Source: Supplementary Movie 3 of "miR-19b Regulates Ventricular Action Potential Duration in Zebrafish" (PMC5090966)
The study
The authors reduce the microRNA miR-19b in zebrafish embryos, by morpholino injection (MO19b) or CRISPR/Cas9, and test what this does to heart function and cardiac electrical activity.

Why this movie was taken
Movies 3 and 4 are cited together for a drug test in which control-injected and MO19b-injected embryos are treated at 48 hpf with terfenadine (30 µM in the reported comparison), a blocker of the repolarizing potassium current IKr. The caption gives only the movie number, so whether this fish is the control or the MO19b embryo is not certain. It is a single live brightfield view of the head and anterior body; no fluorescent marker is visible, although the paper used the heart reporter line Tg(myl7:GFP) for this test. The large dark round structures are the eyes. The grey-blue strips at the sides appear to be a software window. No clock, scale bar or frame interval is given.

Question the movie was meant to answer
How do the atrium and ventricle beat, in rate, regularity and relation to each other, under this drug?

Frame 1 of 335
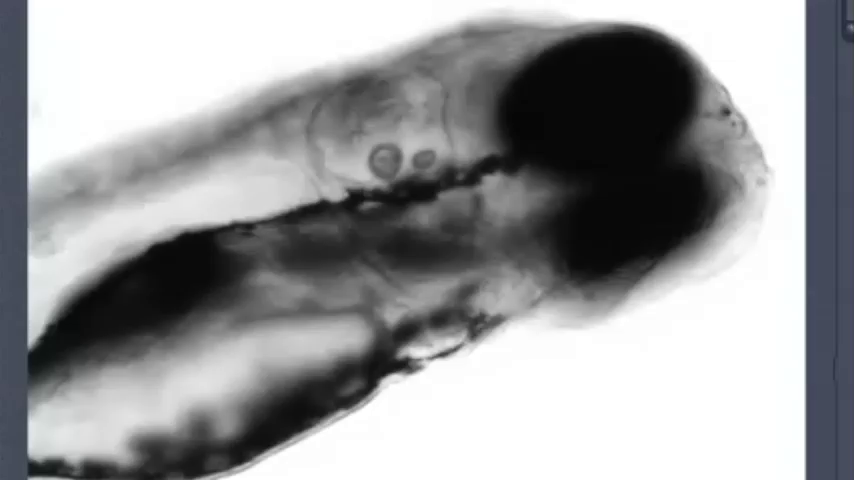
The system is the two-chambered heart of a zebrafish embryo, lying beneath the head between the eyes and the yolk. Normally, pacemaker cells at the venous inflow fire first. The impulse spreads across the atrium, slows at the atrioventricular canal, then excites the ventricle, so each atrial beat is followed by one ventricular beat. Ventricular myocytes must repolarize before they can fire again, and IKr, carried by the zebrafish ERG channel, drives much of that step. Terfenadine blocks this current, prolonging the action potential; in other zebrafish work, ERG block slows the heart and can cause 2:1 block, with the ventricle answering every second atrial beat (PMC7844309). The test is whether losing miR-19b changes that vulnerability, though this fish's group is uncertain.

The embryo has well-formed organs: heavily pigmented eyes, and an ear vesicle holding two otoliths behind them. The heart probably occupies the small wedge low in the throat, between the front of the yolk and the lower eye. There a dark band arches over a bright slit along the belly, probably heart above pericardial fluid, with paler tissue above it crossed by a thin oblique line. Pigment and overlying tissue obscure the walls, so I cannot yet separate atrium from ventricle. One still image cannot show contraction phase, rate or rhythm.

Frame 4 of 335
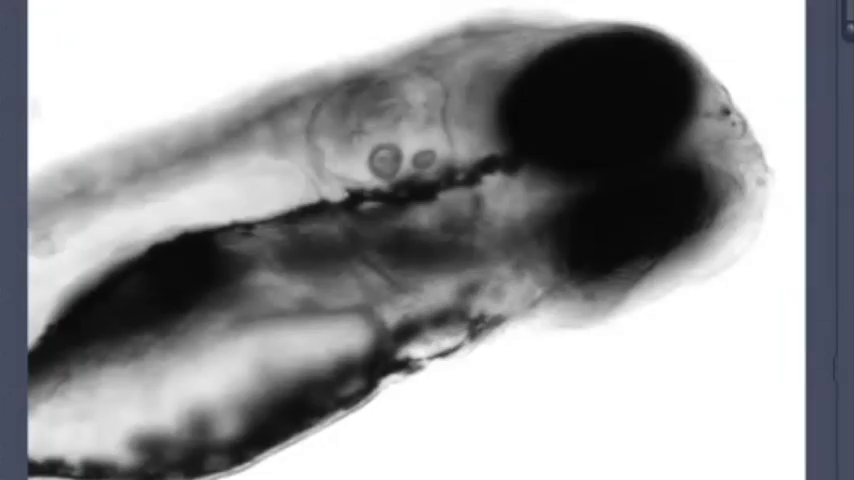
The heart probably begins to eject blood toward the head. Over the first three frames it hardly changes: the dark ventral band is thick and the tissue beside the oblique line is pale. By frame 4 a round grey patch has appeared abruptly in the pale tissue of the throat, between the band and the lower eye, where it was absent a frame earlier. In the same step the band starts to thin and the tissue beside the oblique line starts to darken. The otoliths, eyes and yolk edge hold still, so the body is not moving.

In brightfield, blood cells entering the light path absorb light, so the patch would fit blood arriving in the outflow tract, with the ventral band as the ventricle that sends it. A wall moving into focus could look similar. The darkening tissue beside the line may be an atrium starting to refill. The change is a clear step, but it has not repeated, so chamber identity, rate and atrioventricular coupling remain unreadable.

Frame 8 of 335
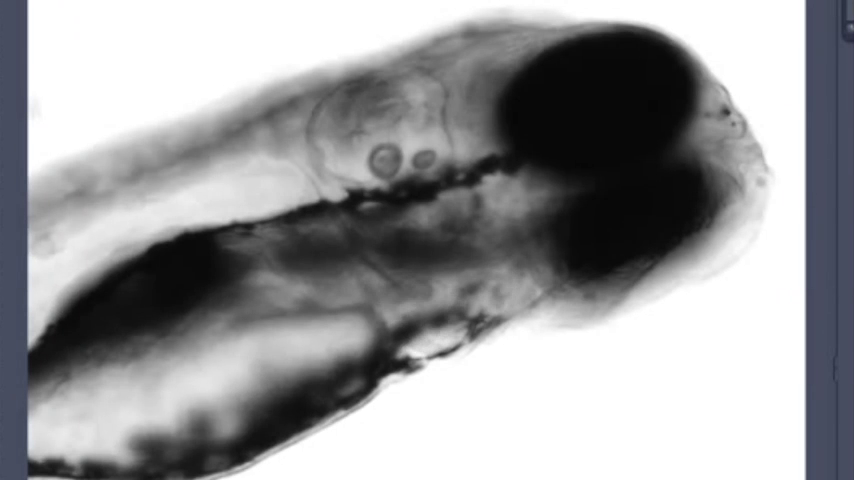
The ventricle probably empties while the atrium refills. Between frames 4 and 7 the dark ventral band thins and draws back from the belly, widening the bright gap beneath it, which is probably pericardial fluid. Over the same frames grey tissue with a rounded front edge spreads from beside the oblique line into the pale area ahead of the yolk. The otoliths and eyes stay in place, so the embryo is not shifting.

One region losing dark material as another gains it fits two chambers out of phase, with blood leaving a ventral ventricle as venous blood enters an atrium lying above it. The round throat patch stays dark throughout, as it would if the outflow tract were still holding ejected blood. A contracting wall thickening in the light path could mimic part of this, and a single heart swinging away from the belly could move the band. With no completed cycle, rate, coupling and any terfenadine effect remain unreadable.

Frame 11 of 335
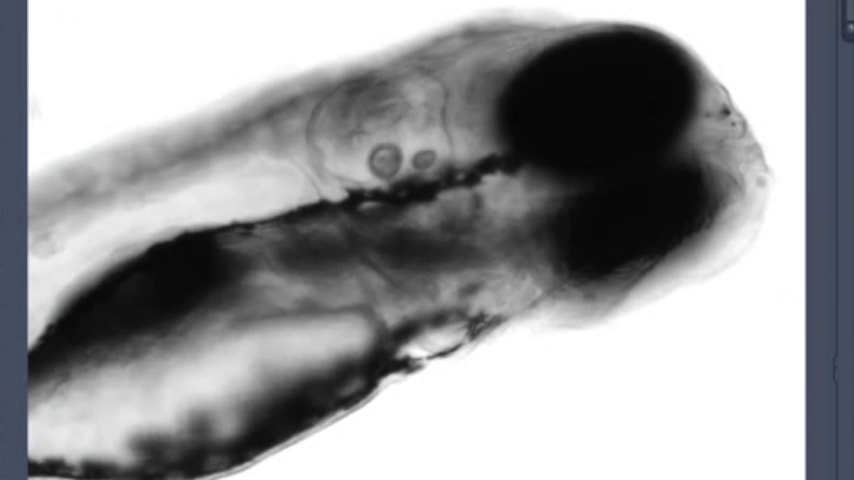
The heart is probably between beats, with the ventricle emptied and the atrium still filling. The ventral band stays thin and the gap beneath it wide, with no change across the interval. The grey tissue beside the oblique line darkens a little more and its front edge creeps toward the throat, as a chamber would while blood keeps arriving from the veins. The round throat patch fades and breaks up, which would suit blood draining onward from the outflow tract into the arteries. A darker spot between the band and the patch does not change. The otoliths and eyes do not move.

The ventricle does not widen while the atrium fills, so little blood seems to pass between them at this stage; the atrioventricular canal may be closed, or the pressures may be too nearly equal to drive flow. No individual cells can be followed. No cycle is complete, so rate, coupling and any terfenadine effect remain open.

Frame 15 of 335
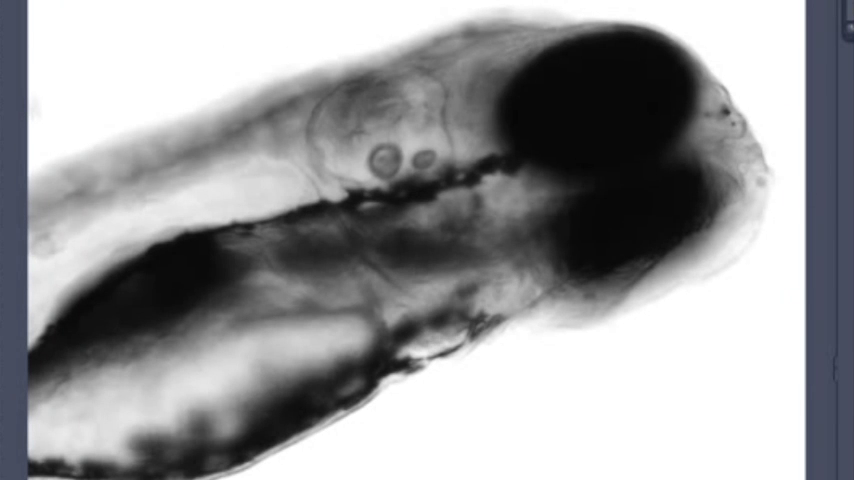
The atrium probably contracts and pushes its blood into the ventricle. The rounded grey tissue beside the oblique line keeps enlarging until frame 13, then gives way to paler tissue over two frame steps. In the same two steps the dark ventral band thickens and bulges toward the belly, narrowing the bright gap, and the dark spot ahead of it comes to adjoin the band. The otoliths, eyes and yolk edge hold still, so this is not a body twitch.

One region clearing exactly as its neighbour swells fits transfer of blood from an upper atrium to a ventral ventricle. The ventricle had stayed narrow until now, so the atrial push seems to supply most of its filling. The round throat patch does not darken at this moment, which suits an outflow tract not yet receiving blood; a whole heart swinging toward the belly could still explain the other two changes. The heart at frame 15 looks as it did at frame 1, so one cycle probably takes about 14 frames. Whether the ventricle answers this beat is still to come.

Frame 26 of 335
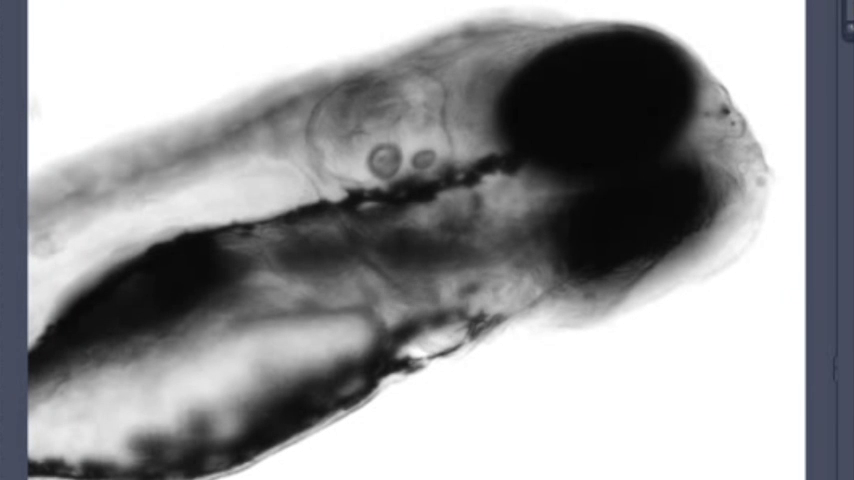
The ventricle probably answers the atrial beat, emptying toward the head while the atrium refills. The ventral band is still thick at frame 17. At about frame 18 the round throat patch darkens again, and from there to frame 21 the band thins and draws back from the belly, reopening the gap. Grey tissue returns beside the oblique line over the same frames and goes on enlarging through frame 26, as blood re-enters the atrium.

The order is now atrium, then ventricle, then outflow, repeating what frames 4 to 8 showed. The throat patch darkens about four frames after the atrium empties, so it follows neither chamber exactly, nor its mirror image; a single swinging heart would not easily give that third timing. If the identities are right, this atrial beat was conducted, and the two ventricular emptyings seen so far, near frames 6 and 20, are about 14 frames apart. Two beats cannot establish regularity or exclude intermittent block under terfenadine, and without a frame interval they give no rate.

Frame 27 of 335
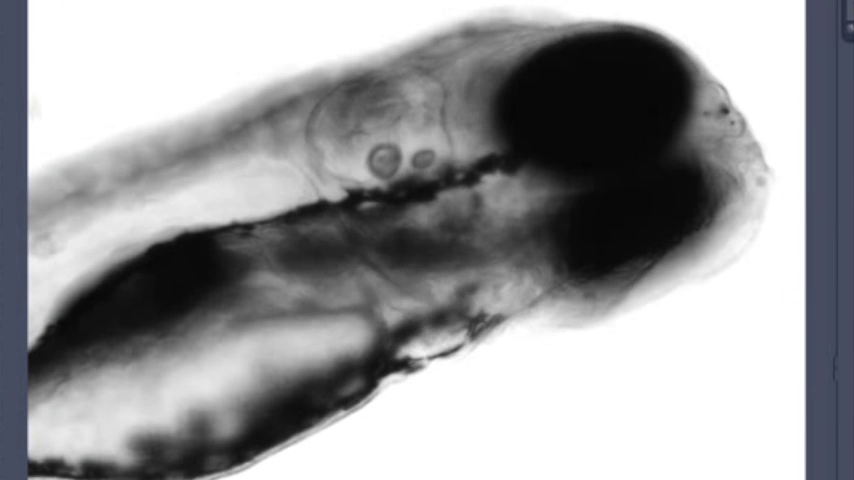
The atrium probably begins its second contraction in this movie, emptying into a relaxed ventricle. Within one frame step, the rounded grey tissue beside the oblique line, which had been enlarging since about frame 18, shrinks back, though it is not yet as pale as at frame 15. The ventral band thickens and bulges into the bright gap beneath it. The otoliths hold still, so this is heart motion.

The same sites change in the same direction as at frame 14, so a repeating cycle is secure. The two emptyings are about 13 frames apart. The atrium fills gradually for eight or nine frames and then empties quickly, as expected if a rapidly spreading impulse triggers nearly synchronous shortening of atrial myocytes. One eye also turns slightly in this step, while the ear, the other eye and the head outline stay put, so it is probably a brief pull by the eye muscles and not part of the beat. The ventricle's answer is still to come, so intermittent block under terfenadine remains untested.

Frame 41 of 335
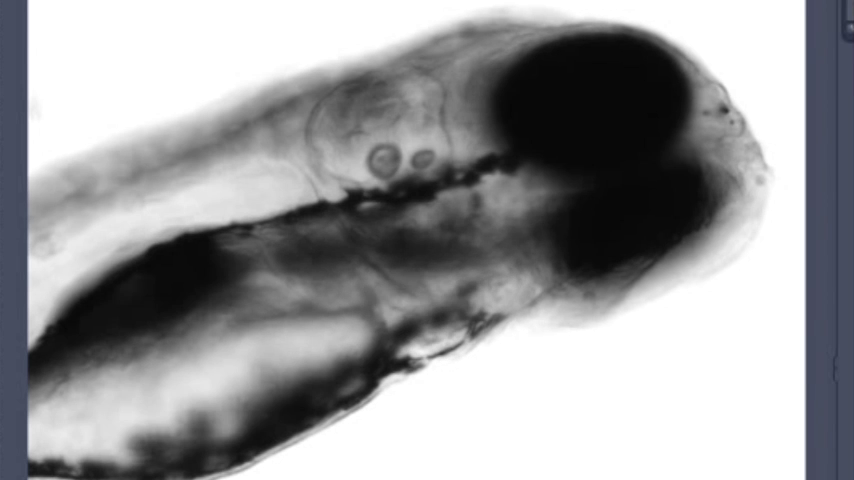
The ventricle probably answers the second atrial beat, and the atrium then begins a third. The atrium finishes emptying at frame 29, when the ventral band is thickest. By frame 32 the round throat patch has darkened, and by about frames 32 to 34 the band has thinned, as in the previous ejection. Grey tissue returns beside the oblique line over the same frames and enlarges through frame 40, consistent with the atrium refilling. At frame 41 it is part-way through emptying again and the band is thickening.

The atrial emptyings now fall near frames 14, 27 and 41, so the two intervals are about 13 and 14 frames, equal within the sampling. If the chamber identities are right, both completed atrial beats were followed by ventricular emptying about six frames later. This suggests 1:1 conduction so far, with the ventricle repolarizing in time for each impulse, and it argues against sustained 2:1 block here. One eye finishes a small turn by frame 31 without disturbing the beat. The response to the third beat remains untested.

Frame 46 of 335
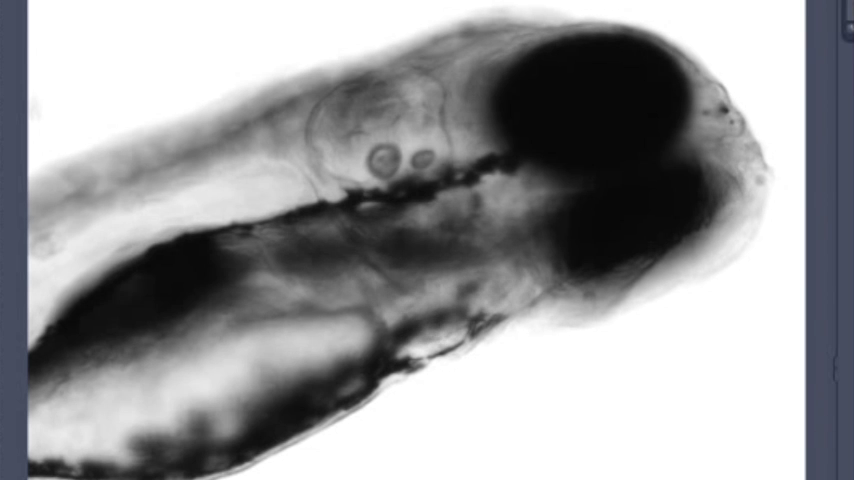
The atrium finishes its third emptying into the ventricle, and the ventricle probably begins to eject. At frames 41 and 42 a wedge of grey tissue still lies beside the oblique line; by frame 43 pale tissue has replaced it, so atrial contraction again takes about two frames, and the ventral band is at its thickest. At frames 45 and 46 the round throat patch darkens sharply, and by frame 46 the band has just started to thin and grey tissue is returning beside the line.

The throat darkening comes about four frames after the atrium is half emptied, the same delay as in the beats before, and precedes most of the band's narrowing. That order fits blood reaching the outflow tract as soon as ventricular shortening starts. The impulse has therefore probably crossed the atrioventricular canal a third time, although the ejection is not yet complete. With two earlier conducted beats, 1:1 coupling remains the best reading.

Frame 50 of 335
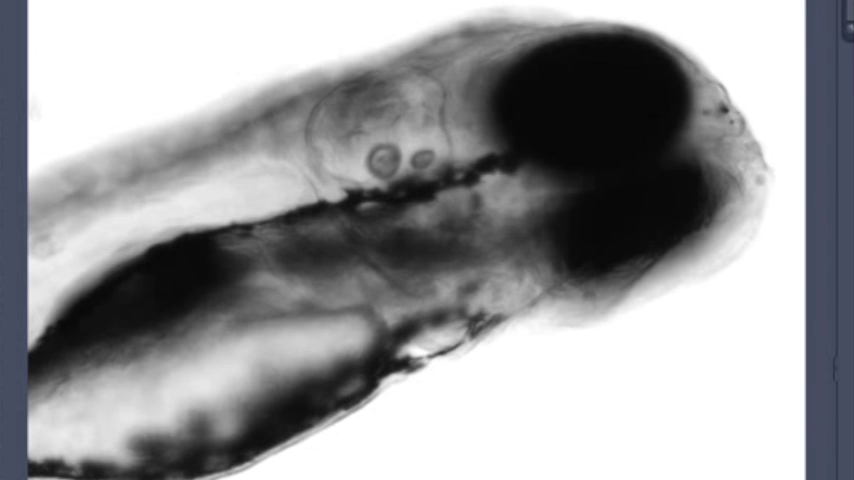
The ventricle probably completes its answer to the third atrial beat, ejecting as the atrium refills. The ventral band thins steadily from frame 46 and by frames 49 to 50 is narrow, with the bright gap beneath it wide. Grey tissue beside the oblique line enlarges over the same frames, consistent with venous blood entering a relaxing atrium while the ventricle shortens. The round throat patch begins to lighten, as if the outflow tract were already passing blood on. The otoliths stay fixed.

The ventricle is half emptied about six frames after the atrium, just as in the two previous beats, so the delay between the chambers is constant here. If the chamber identities hold, three of three atrial beats have now been conducted, strengthening 1:1 coupling and further weakening sustained 2:1 block. Slow repolarization under terfenadine could still be present without dropping beats, and rarer block remains untested.

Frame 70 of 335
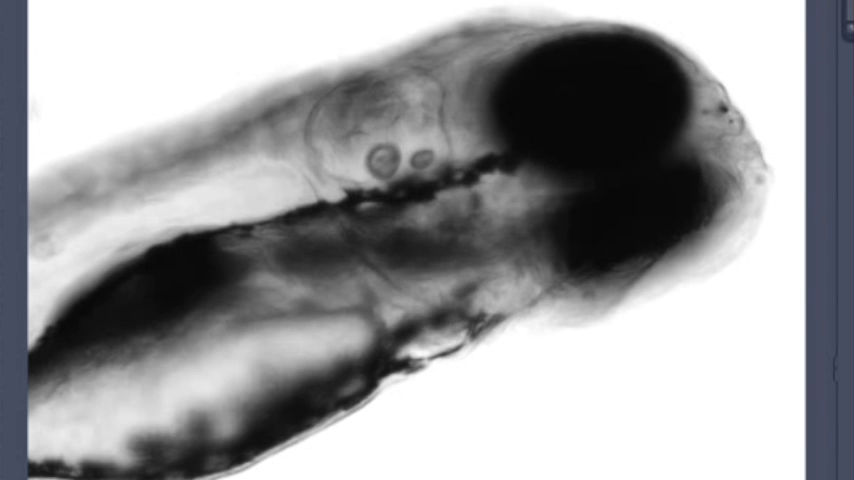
The heart repeats the same sequence, with the ventricle probably answering the fourth atrial beat before the atrium fires a fifth. By frame 56 pale tissue has replaced the grey atrial tissue beside the oblique line, and the ventral band has thickened into the gap beneath it. The round throat patch darkens at frame 60, and by frames 61 to 63 the band has narrowed and the grey tissue is returning, as expected if the ventricle ejects while the atrium refills. The atrium goes on filling through frame 68 and has emptied again by frame 70.

The fourth and fifth atrial emptyings fall near frames 55 and 69 to 70, each about 14 frames after the one before, close to the earlier cycle of 13 to 14 frames and without clear slowing. If the chamber identities hold, four of four atrial beats have conducted, so the ventricle still appears to recover in time. The gap around the heart returns to a similar size each cycle, suggesting no progressive chamber distension. The fifth ventricular response, rarer block and subtler prolongation remain untested.

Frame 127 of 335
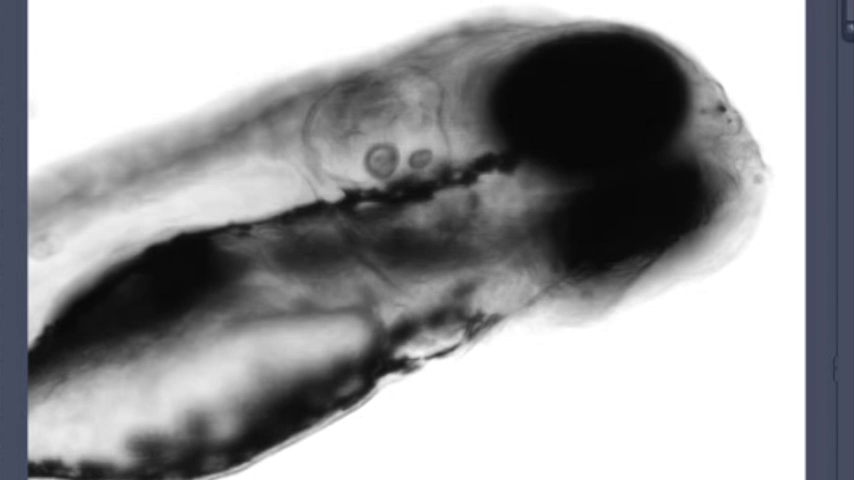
The heart beats four more times in this stretch, and the ventricle probably answers every one. It responds to the fifth atrial beat near frame 75; the atrium then empties near frames 84, 98 and 112, and the ventral band narrows near 90, 104 and 118. Each time the round throat patch darkens before the band has finished narrowing, and grey tissue returns beside the oblique line as the band draws back. In the last of these cycles the band is narrowest near frames 122 to 123; the atrial site then pales from about frame 125 and the band thickens again by 127, so the atrium has started a ninth beat.

The ventricle follows the atrium by about six frames throughout, and the cycle stays at 13 to 14 frames, so neither the pacemaker nor the passage of the impulse shows slowing. Eight of eight completed atrial beats have conducted if the chamber identities hold. The size of the ventricular excursion is steady, with no alternation between strong and weak beats. The ventricle evidently recovers in time, although terfenadine could prolong repolarization without dropping beats.

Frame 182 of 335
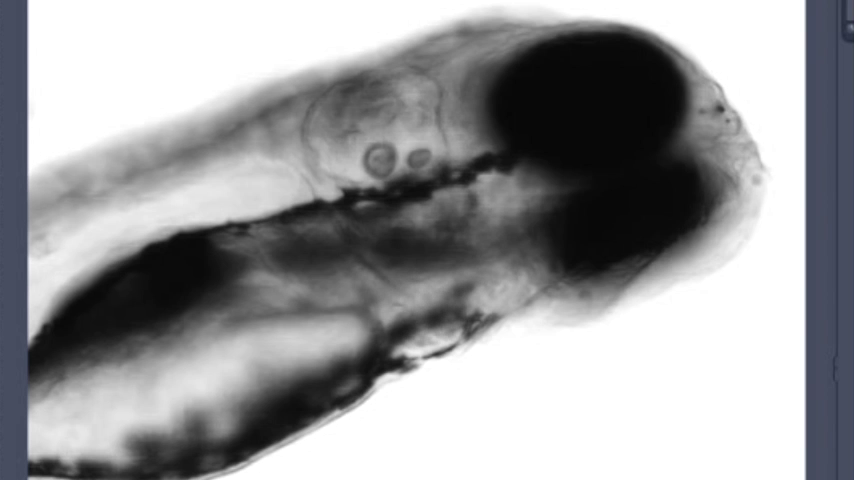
The heart keeps beating in the same order, with one ventricular ejection after every atrial emptying. The ventricle answers the ninth atrial beat near frame 131; the atrium empties near frames 139, 153 and 167, and the ventral band narrows near 145, 159 and 173. In the last cycle the atrial site is pale and the band thick at frames 168 to 171, as expected of a freshly filled ventricle; the band then draws back, and by 177 to 179 the gap is wide and grey tissue has refilled the atrial site. The atrium empties again by 182, as the band thickens.

Four cycles fill the 55 or so frames since 127, so the pacemaker shows no slowing, and the six-frame delay between the chambers is unchanged. The ventricle's excursion also looks undiminished. Twelve of twelve completed atrial beats have conducted. IKr block could still be lengthening each action potential, but the ventricle recovers before every impulse so far, which argues against 2:1 or intermittent block in this stretch.

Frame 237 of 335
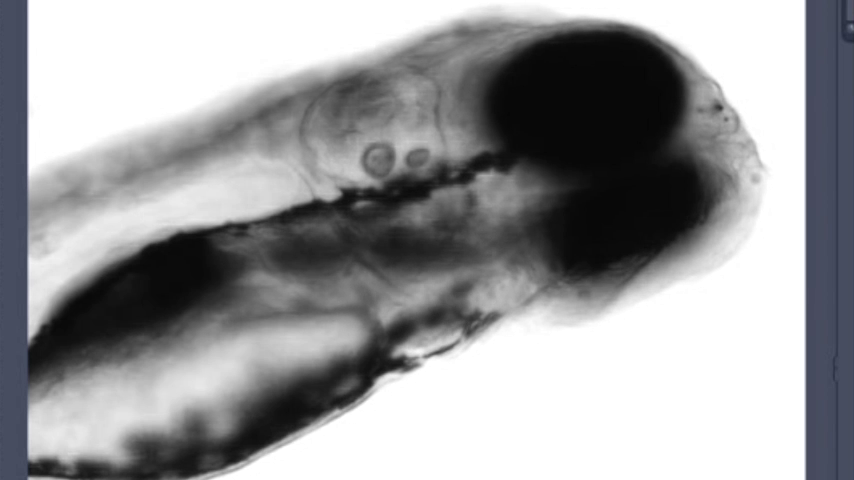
The heart has kept its rhythm, with the ventricle still answering each atrial beat. The ventricle empties near frame 186 in answer to the thirteenth atrial beat; the atrium then empties near frames 195, 209 and 222, and the ventral band narrows near 201, 214 and 228. In the last cycle the atrial site is pale and the band thick at frames 223 to 225; by 230 to 232 the band has drawn back and grey tissue has refilled the atrial site. The atrium has emptied again by 235 to 237.

The cycle is again 13 to 14 frames, and the delay from atrium to ventricle stays at five to six frames, so conduction through the atrioventricular canal has not visibly lengthened. Sixteen of sixteen completed atrial beats have conducted. The ventricular excursion is undiminished, giving no sign of failing contraction. The gap beneath the heart has not widened; it narrows slightly as the belly skin creeps inward, the opposite of fluid building up. Steady coupling fits enough repolarization reserve at this rate, but it cannot measure action potential duration or identify this fish's group.

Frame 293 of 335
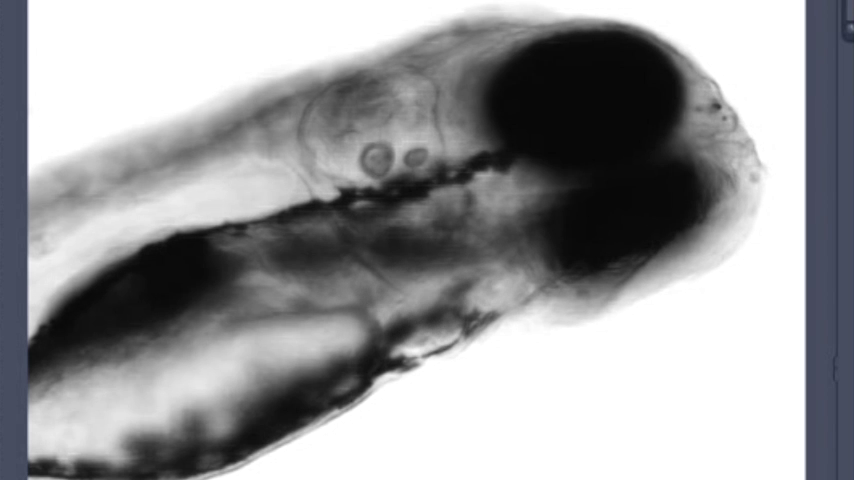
The heart is still beating in the same order near the end of the movie, and the ventricle again empties once after each atrial emptying. It answers the seventeenth atrial beat near frame 241; the atrium then empties near frames 249, 263 and 277, and the ventral band narrows near 256, 269 and 283. In the last cycle the atrial site is pale and the band bulges into the gap at frame 279. The band draws back from about 281 and is narrowest near 286 to 288, when grey tissue has refilled the atrial site. That site then pales and the band thickens again by 293.

Four cycles of about 14 frames fit between 237 and 293, so the pacemaker has not slowed. Consecutive ventricular beats are seen at every cycle, which a 2:1 pattern would not allow, and twenty of twenty completed atrial beats have conducted. Successive ejections are similar in size, so there is no sign of alternation, which often precedes block, or of weakening contraction. Prolonged repolarization under terfenadine that stops short of dropping beats cannot be excluded.

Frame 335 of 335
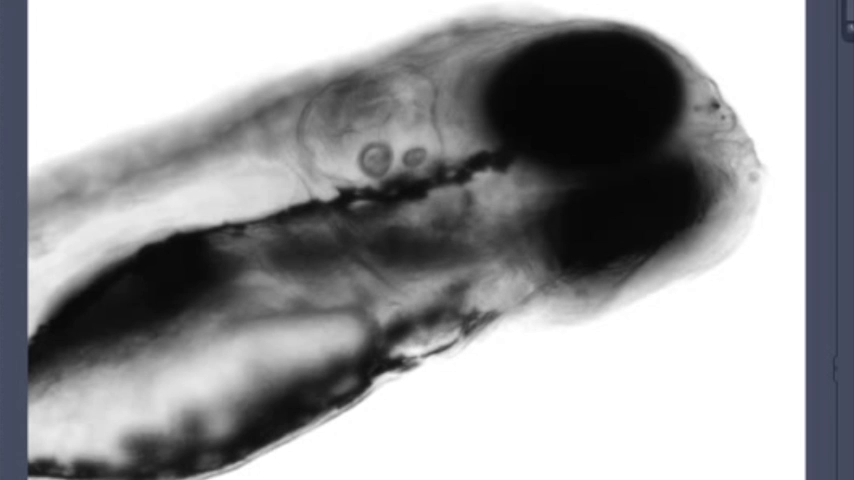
The heart ends the movie in the same sequence. The ventricle answers the twenty-first atrial beat near frame 297; the atrium empties near frames 306 and 319, and the ventral band narrows near 311 and 325. In the last full cycle the atrial site is pale and the band thick at frame 321. The band draws back from 323 and is narrowest near 328 to 330 as grey tissue refills the atrial site, which then pales by 333 while the band thickens through 335. Refilling takes several frames but emptying only about two, as expected if atrial muscle contracts nearly together.

Every atrial beat whose answer falls within the movie, 23 in all, has been followed by a ventricular beat; the twenty-fourth comes too late to be judged. Intervals between atrial emptyings stay within about 13 to 14 frames. If the chamber identities hold, the heart is in steady 1:1 rhythm with no dropped beat, so the ventricle keeps enough repolarizing capacity at this rate. Action potential prolongation without block, absolute rate and this fish's group remain undetermined.

